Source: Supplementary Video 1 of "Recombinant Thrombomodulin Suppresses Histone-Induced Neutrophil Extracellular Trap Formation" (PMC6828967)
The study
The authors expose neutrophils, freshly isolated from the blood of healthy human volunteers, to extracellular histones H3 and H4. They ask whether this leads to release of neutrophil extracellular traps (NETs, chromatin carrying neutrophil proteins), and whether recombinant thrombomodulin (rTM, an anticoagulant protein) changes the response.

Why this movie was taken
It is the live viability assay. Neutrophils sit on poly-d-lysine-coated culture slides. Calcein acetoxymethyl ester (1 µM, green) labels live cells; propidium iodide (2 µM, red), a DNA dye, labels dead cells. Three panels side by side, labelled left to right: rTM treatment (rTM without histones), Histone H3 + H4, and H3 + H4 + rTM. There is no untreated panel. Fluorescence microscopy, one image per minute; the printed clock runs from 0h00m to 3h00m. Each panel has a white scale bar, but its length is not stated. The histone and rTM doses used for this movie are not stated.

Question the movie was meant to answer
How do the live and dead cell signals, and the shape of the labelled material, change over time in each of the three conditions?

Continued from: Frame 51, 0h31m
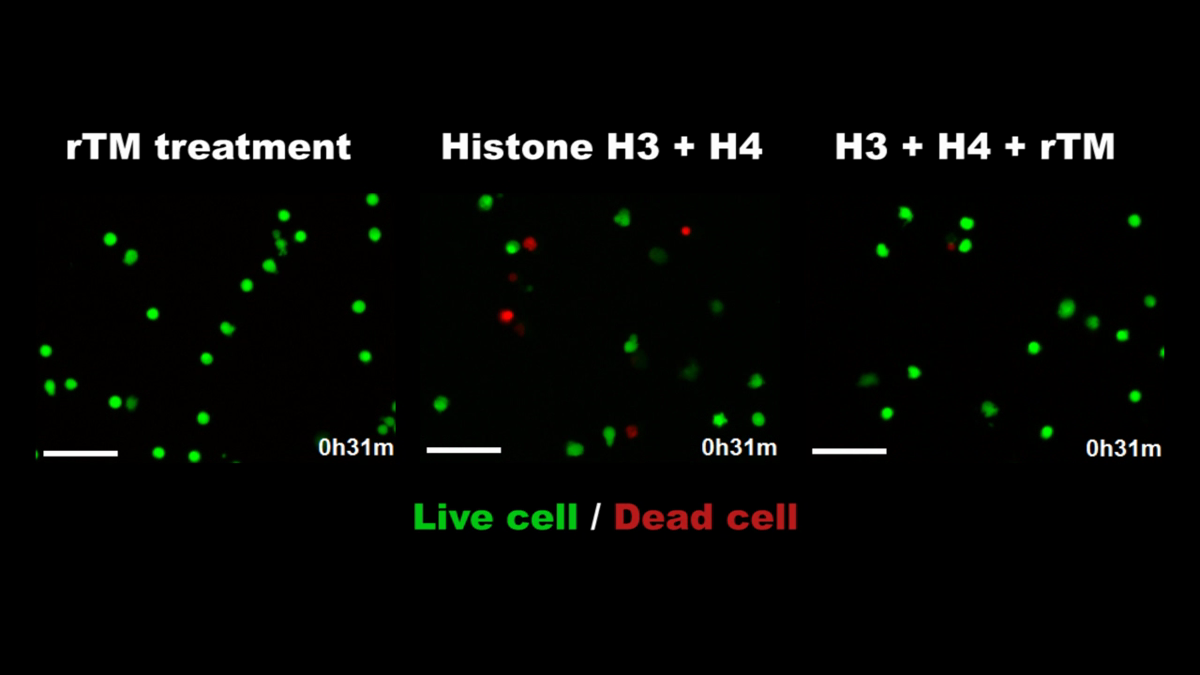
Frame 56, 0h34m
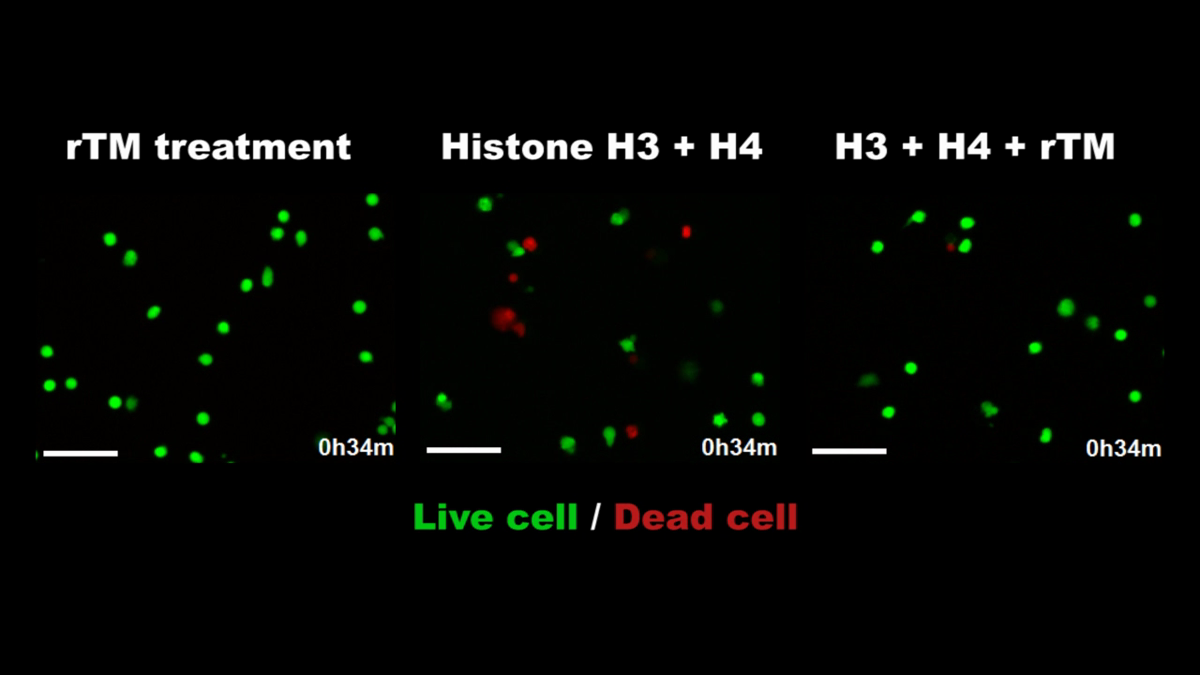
Under histones alone, one dead neutrophil now spreads its DNA: the compact propidium iodide spot of the lower early-dead cell gains a halo by 0h32m, then becomes a diffuse cloud wider than a rounded live cell by 0h34m. The stained area doubles in these three minutes while its total signal rises by less than a third and its bright core dims, so chromatin is probably loosening and moving outward, not just taking up more dye. This supports the nuclear swelling suspected at 0h31m and is the first NET-like change here. It comes about 15 minutes after membrane failure, so passive swelling of an already ruptured cell remains possible alongside active NET formation. Other dead cells' DNA remains compact.

The second failing group now splits. The cell beside a bright neighbour gains a clear propidium iodide speck, confirming death. Another has lost nearly all its calcein and shows a first trace of propidium iodide from 0h33m. The third keeps over a third of its calcein and excludes the dye.

With rTM alone, the lobed cell re-rounds and brightens, confirming reversible spreading. With histones plus rTM, cells still move and no new death appears.

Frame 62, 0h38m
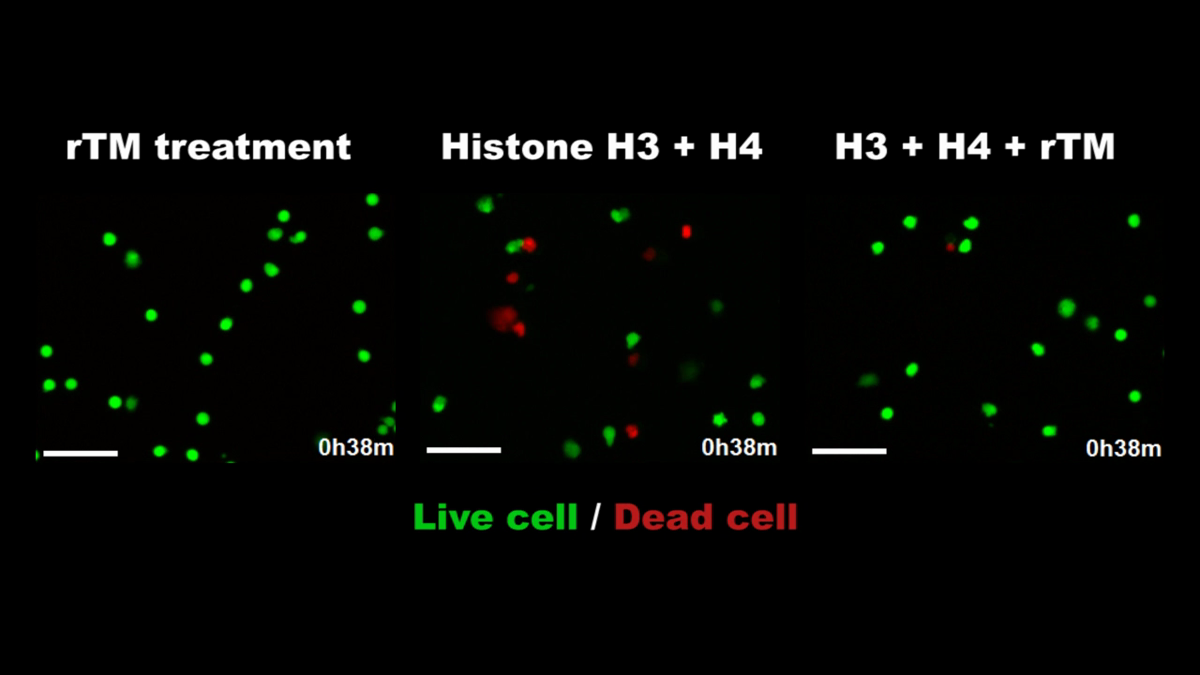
Under histones alone, dead neutrophils keep accumulating propidium iodide on their DNA. The cell that had lost nearly all its calcein, whose first trace appeared at 0h33m, strengthens gradually to 0h38m, confirming that its membrane has failed. The compact spots of several cells that died earlier also brighten, including the one beside the DNA cloud, without spreading to match. More dye reaching confined chromatin explains this better than NET release.

The cloud itself stays diffuse but widens by only about a tenth after 0h34m, and its total signal is steady. Its expansion therefore slows, perhaps because the loosened chromatin remains anchored or tangled; that does not settle active NET formation versus passive swelling.

A broad cell at the lower edge starts to leak: after 0h36m it dims and loses about a quarter of its total calcein within two minutes, more than spreading can explain, yet it excludes propidium iodide. The other partly drained cell has stopped losing calcein and also stays unstained, so a leak need not run straight to death; membrane repair may be holding it.

With rTM alone, cells extend lobes and round up without dying. With histones plus rTM, a tailed cell compacts, another gathers itself in, and the single dead nucleus has no successors.

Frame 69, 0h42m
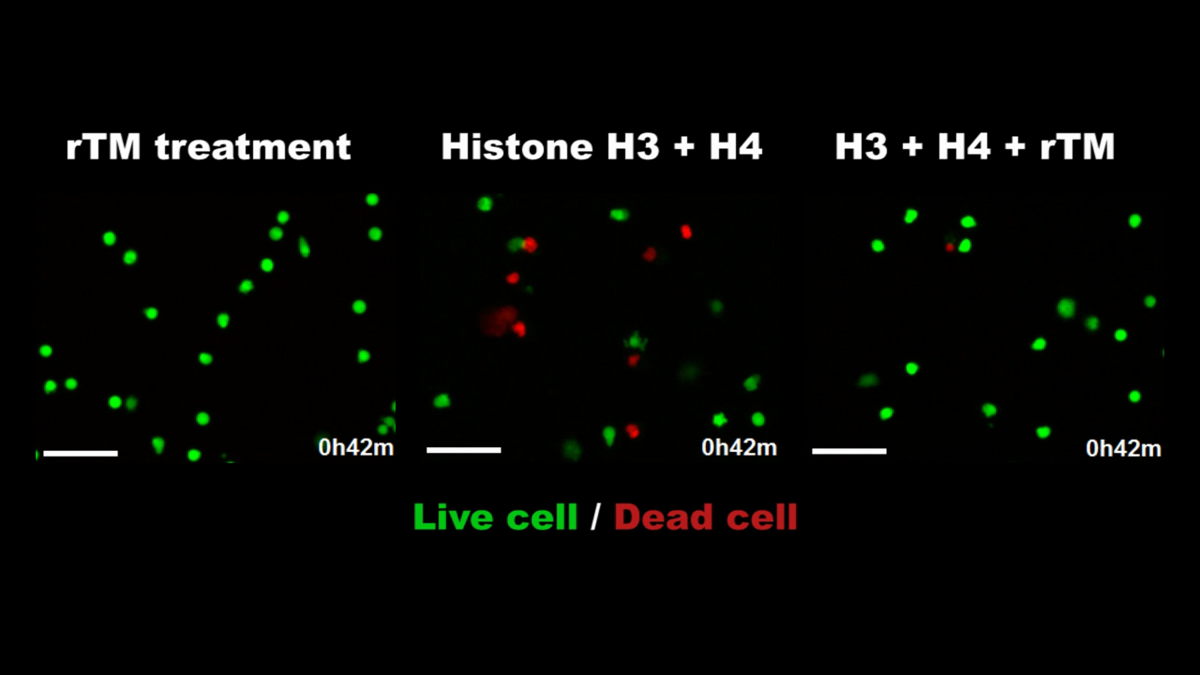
Under histones alone, the DNA cloud from the lower early-dead neutrophil is loosening again after a pause. From about 0h40m the cloud dims and becomes lopsided, and by 0h42m a faint fan extends away from its compact dead neighbour, with denser material left on the other side. The chromatin is probably unfolding unevenly, perhaps pulled by fluid movement or held by local attachments. This is more NET-like than a swollen round nucleus, but active release remains unproven. The other dead cells' DNA stays compact, and the faintly stained upper cell brightens, as expected if dye is still accumulating.

Three more cells are leaking. A live neutrophil next to a dead one spreads from 0h39m into a dim, ragged shape with several points and loses about a quarter of its total calcein by 0h42m, so membrane injury already accompanies the protrusion. The cell touching the upper early-dead neutrophil loses over a third of its calcein. The broad cell at the lower edge is down to half. None of the three has propidium iodide of its own so far.

With rTM alone, one cell rounds up, then elongates by 0h41m. With histones plus rTM, cells shift only slightly, and neither rTM condition shows a new death.

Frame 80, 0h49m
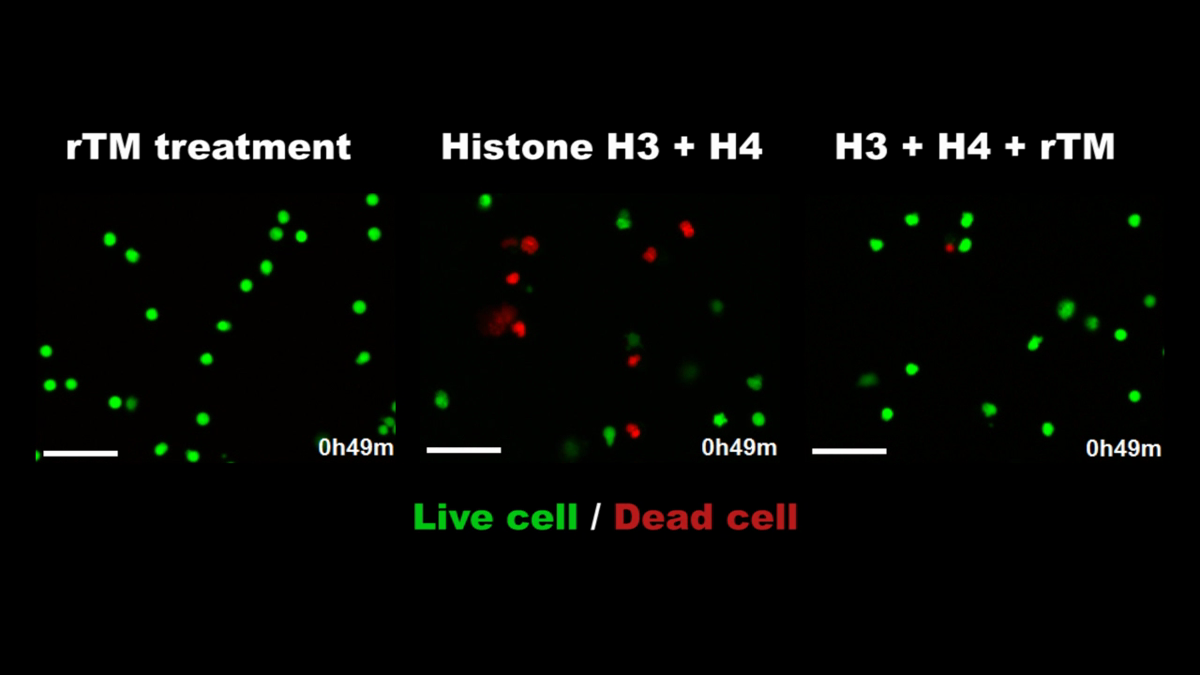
Under histones alone, the neutrophil touching the upper early-dead cell has now died. Its calcein is gone by 0h45m, and faint propidium iodide then emerges at its site, becoming clearer by 0h49m. This stained DNA forms a small, elongated smear, so its chromatin may be less compact than in other dead cells, but it is too faint and small to call a NET.

The ragged cell beside another dead neutrophil shrinks to a dim patch as its calcein falls to well under half, with no clear propidium iodide of its own yet. The broad cell at the lower edge behaves differently: its calcein levels off at about 40 percent of the starting value and no propidium iodide enters. Like the other partly drained cell, it has probably resealed, because an open wound would keep emptying it. The lopsided DNA cloud changes little, while the late-stained upper nucleus keeps brightening.

With rTM alone, elongated cells re-round and one briefly draws out a tail before compacting, with calcein retained. With histones plus rTM, cells still change shape and the single dead nucleus gains no companion.

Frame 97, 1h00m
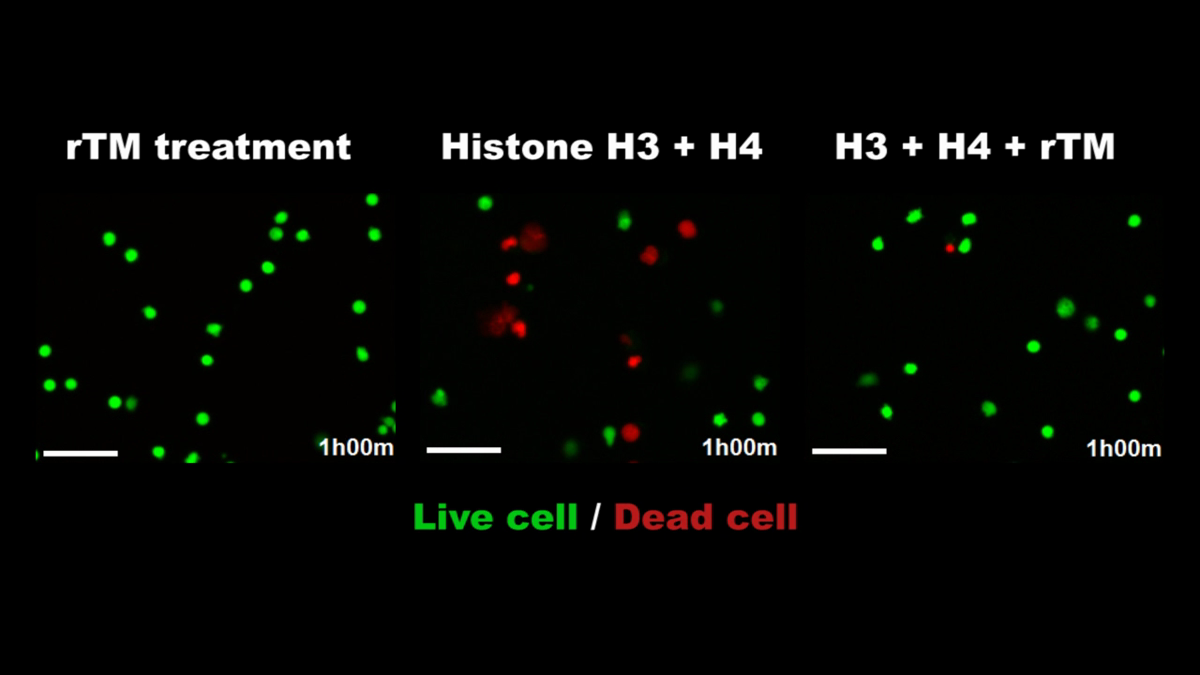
Under histones alone, chromatin loosening is now spreading to several dead neutrophils. The upper early-dead cell's nucleus widens from about 0h50m, and by 1h00m its propidium iodide signal is a broad, dim cloud. Two dead nuclei farther along the upper side also enlarge, and the lobed nucleus near the lower edge becomes a wide, smooth disc between 0h55m and 0h58m. Dye accumulation alone would not dim a nucleus as it widens, so the chromatin is probably decondensing. After the NET inducer PMA, nuclear swelling comes before staining; after a calcium ionophore, membrane pores and staining come first (PMC5423591). The order here fits the second route, which PAD4 could drive if histones let calcium in, but passive swelling after lysis fits equally well. Only the two clouds look NET-like.

The ragged cell gains faint propidium iodide from about 0h53m as its last calcein goes, confirming death. The elongated DNA smear I described at 0h49m has become a compact, bright spot, so it was probably incompletely stained rather than loosened. Part of another stained nucleus also comes into view at the lower edge.

Both rTM conditions retain calcein and keep remodelling their shape. With histones plus rTM, the lone dead nucleus still has no successors.

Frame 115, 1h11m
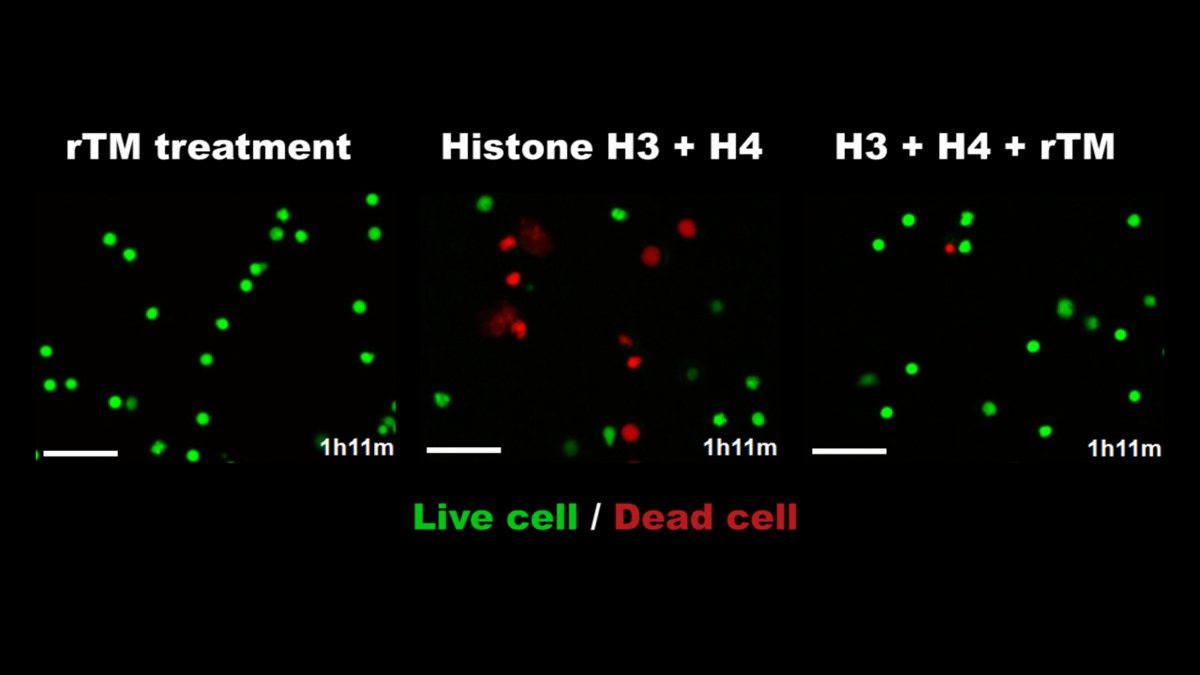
Under histones alone, the wave of killing pauses while chromatin already exposed keeps changing. No further neutrophil clearly dies over these 11 minutes. The remaining cells may be less susceptible, or much of the free histone may already be bound to cells and released DNA. One faint cell gathers into a smaller, better-defined body from about 1h07m, so contraction explains it better than continued leakage; other survivors also change shape.

The upper early-dead cell's DNA cloud becomes more ragged by 1h11m, suggesting that its chromatin is now unfolding unevenly as the lower cloud did. A dead nucleus farther along fills out into a smoother disc, supporting slow post-lysis swelling. The formerly ragged cell gains a stronger but compact propidium iodide spot, meaning more dye has reached confined DNA.

With rTM alone, one cell crawls about a cell width and another moves against its neighbour, leaving a dim trailing lobe by 1h11m. With histones plus rTM, cells keep calcein and the lone dead speck neither spreads nor gains a successor.

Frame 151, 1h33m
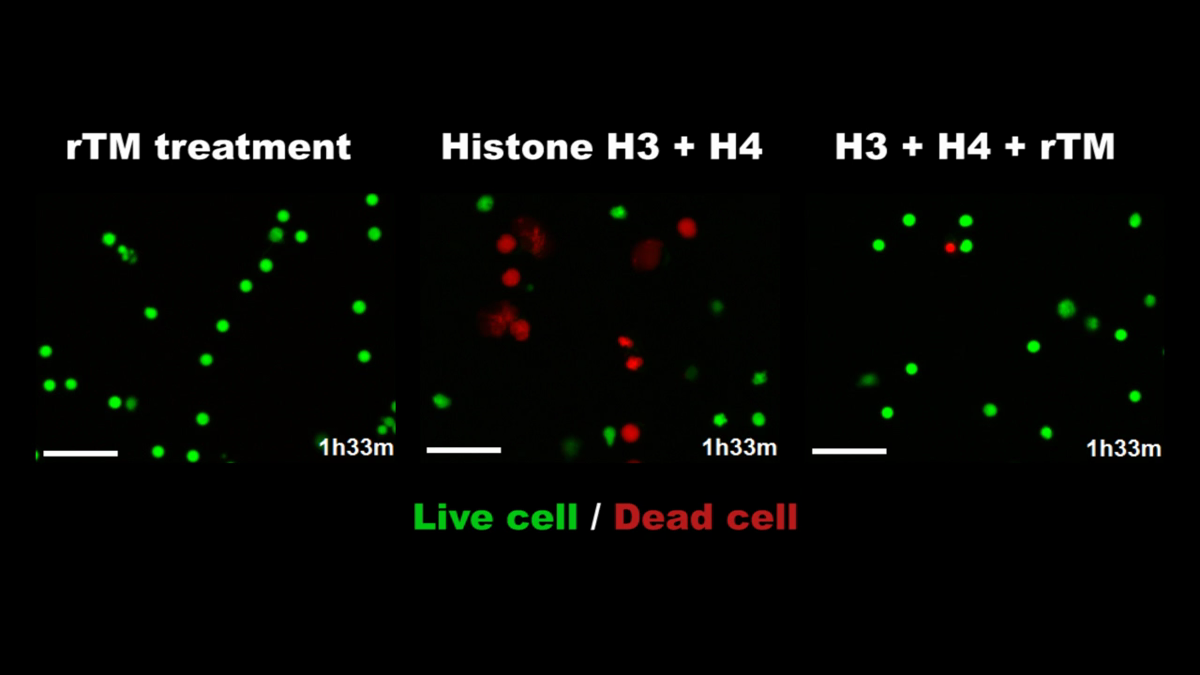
Under histones alone, more dead neutrophils are loosening their chromatin, though no additional cell clearly dies. Three compact nuclei beside the two older DNA clouds swell gradually into smooth, dimmer discs. The isolated discs settle near one size, roughly one and a half times a rounded live cell's footprint. Farther along, a nucleus that has held at that size since about 1h11m widens by half within two minutes at about 1h25m and becomes a faint, irregular cloud by 1h33m, the third here. This suggests a sequence of compact nucleus, swollen disc, then cloud. The shared ceiling and sudden release would fit a nuclear envelope that confines the swelling chromatin until it gives way; PAD4 or granule proteases such as elastase could assist, but this assay cannot show them. The sequence is not uniform: two other discs persist, and two neighbouring nuclei stay compact.

With rTM alone, three ragged cells round up by 1h26m and stay quiet. Another breaks into dim, irregular lobes by 1h33m without propidium iodide, so protrusion is likelier than death. A broad cell in the row sends out thin calcein-filled threads at 1h33m and dims slightly. With histones plus rTM, the live cells barely change and the lone dead nucleus remains compact more than an hour after it was first seen.

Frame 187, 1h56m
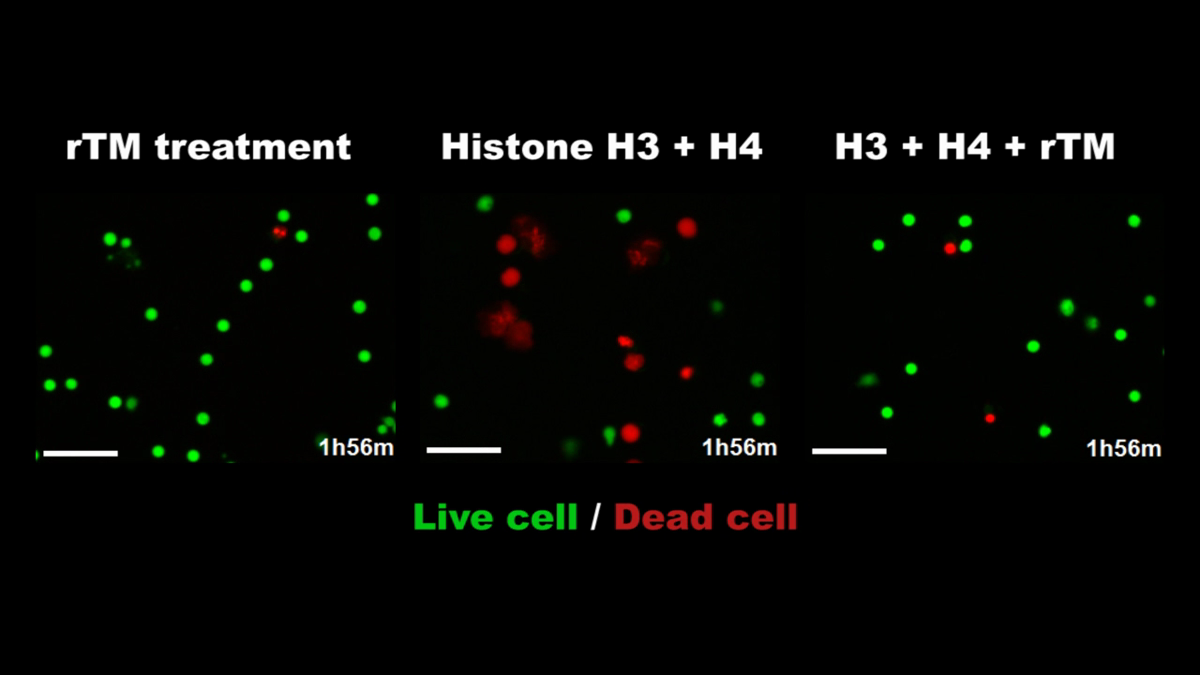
Neutrophils have now died in all three conditions, but so far only histones alone produce spreading DNA. There the killing resumes: the partly drained cell that had held its calcein steady for an hour loses it by about 1h37m, gains a trace of propidium iodide by 1h41m, then brightens as a compact nucleus. Its earlier resealing, if that is what it was, only delayed death.

With histones plus rTM, a cell that began broad and dim but had rounded and brightened over the first hour empties between 1h38m and 1h42m and shows a small, condensed DNA spot by 1h48m. With rTM alone, the broad cell that put out threads at 1h33m loses its calcein between 1h49m and 1h52m. Propidium iodide first stains it diffusely, then resolves into two small spots by 1h56m, probably nuclear lobes or fragments. That first death without added histones suggests some background death, so the new one with histones plus rTM need not mean failed protection.

Under histones alone, the third cloud resolves into coarse strands, probably chromatin unfolding unevenly. The disc beside the lower cloud widens, dims and loses its smooth edge from about 1h48m, supporting the disc-to-cloud sequence; its order after lysis still leaves active NET release unproven.

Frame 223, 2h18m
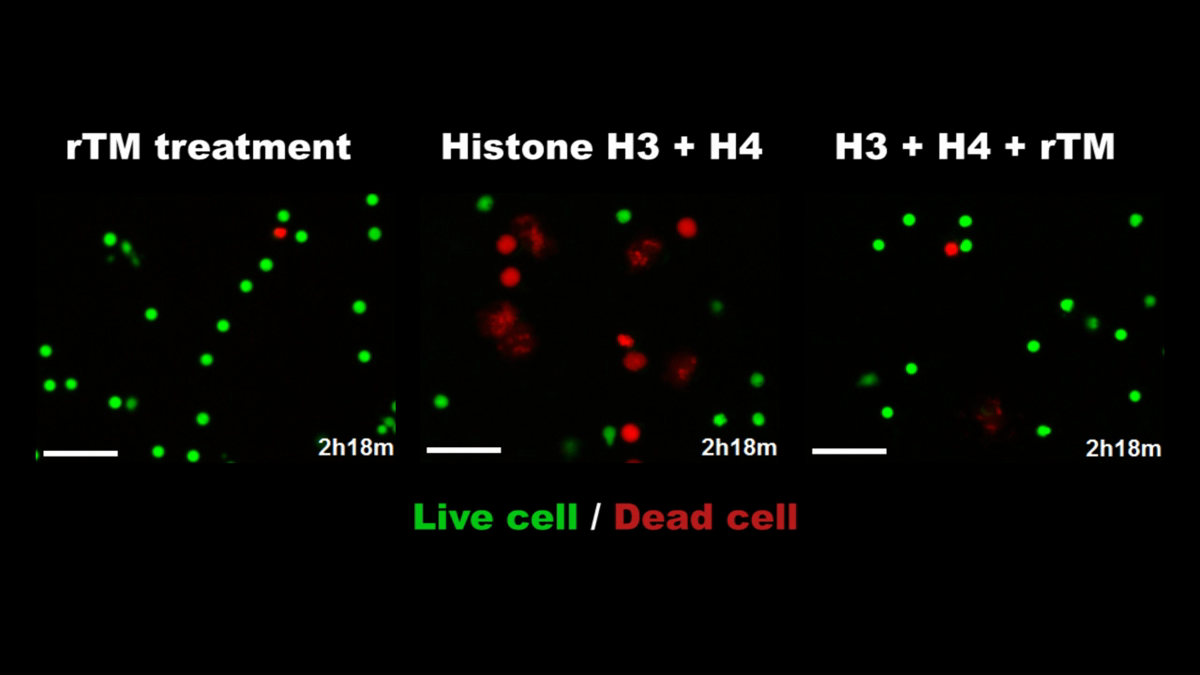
Chromatin spreading now also occurs in neutrophils given histones plus rTM. There, the dead cell lying apart from the others keeps a compact nucleus until about 2h03m, enlarges by 2h07m, fans to one side by 2h11m, and becomes a dim, ragged, NET-like cloud wider than a live cell by 2h18m. Far fewer cells have died here than under histones alone, but rTM, if it is what spares them, does not prevent DNA from opening in one that dies. The older dead nucleus there is swelling slowly too, still with a round outline.

Under histones alone, a compact nucleus swells irregularly by 2h07m and forms a cloud by 2h18m. Neither nucleus shows an obvious smooth-disc stage, so the disc is either optional or brief. The former disc beside the lower cloud breaks into coarse patches, as its unfolding continues. Staining again precedes expansion, by about 20 minutes in both cells. That fits loosening after lysis, but NETs triggered by calcium entry show the same order in other work (PMC5423591).

No new death is clear anywhere. With rTM alone, the dead cell's two spots become one compact signal, probably as more DNA stains, while its lobed live cell partly regathers.

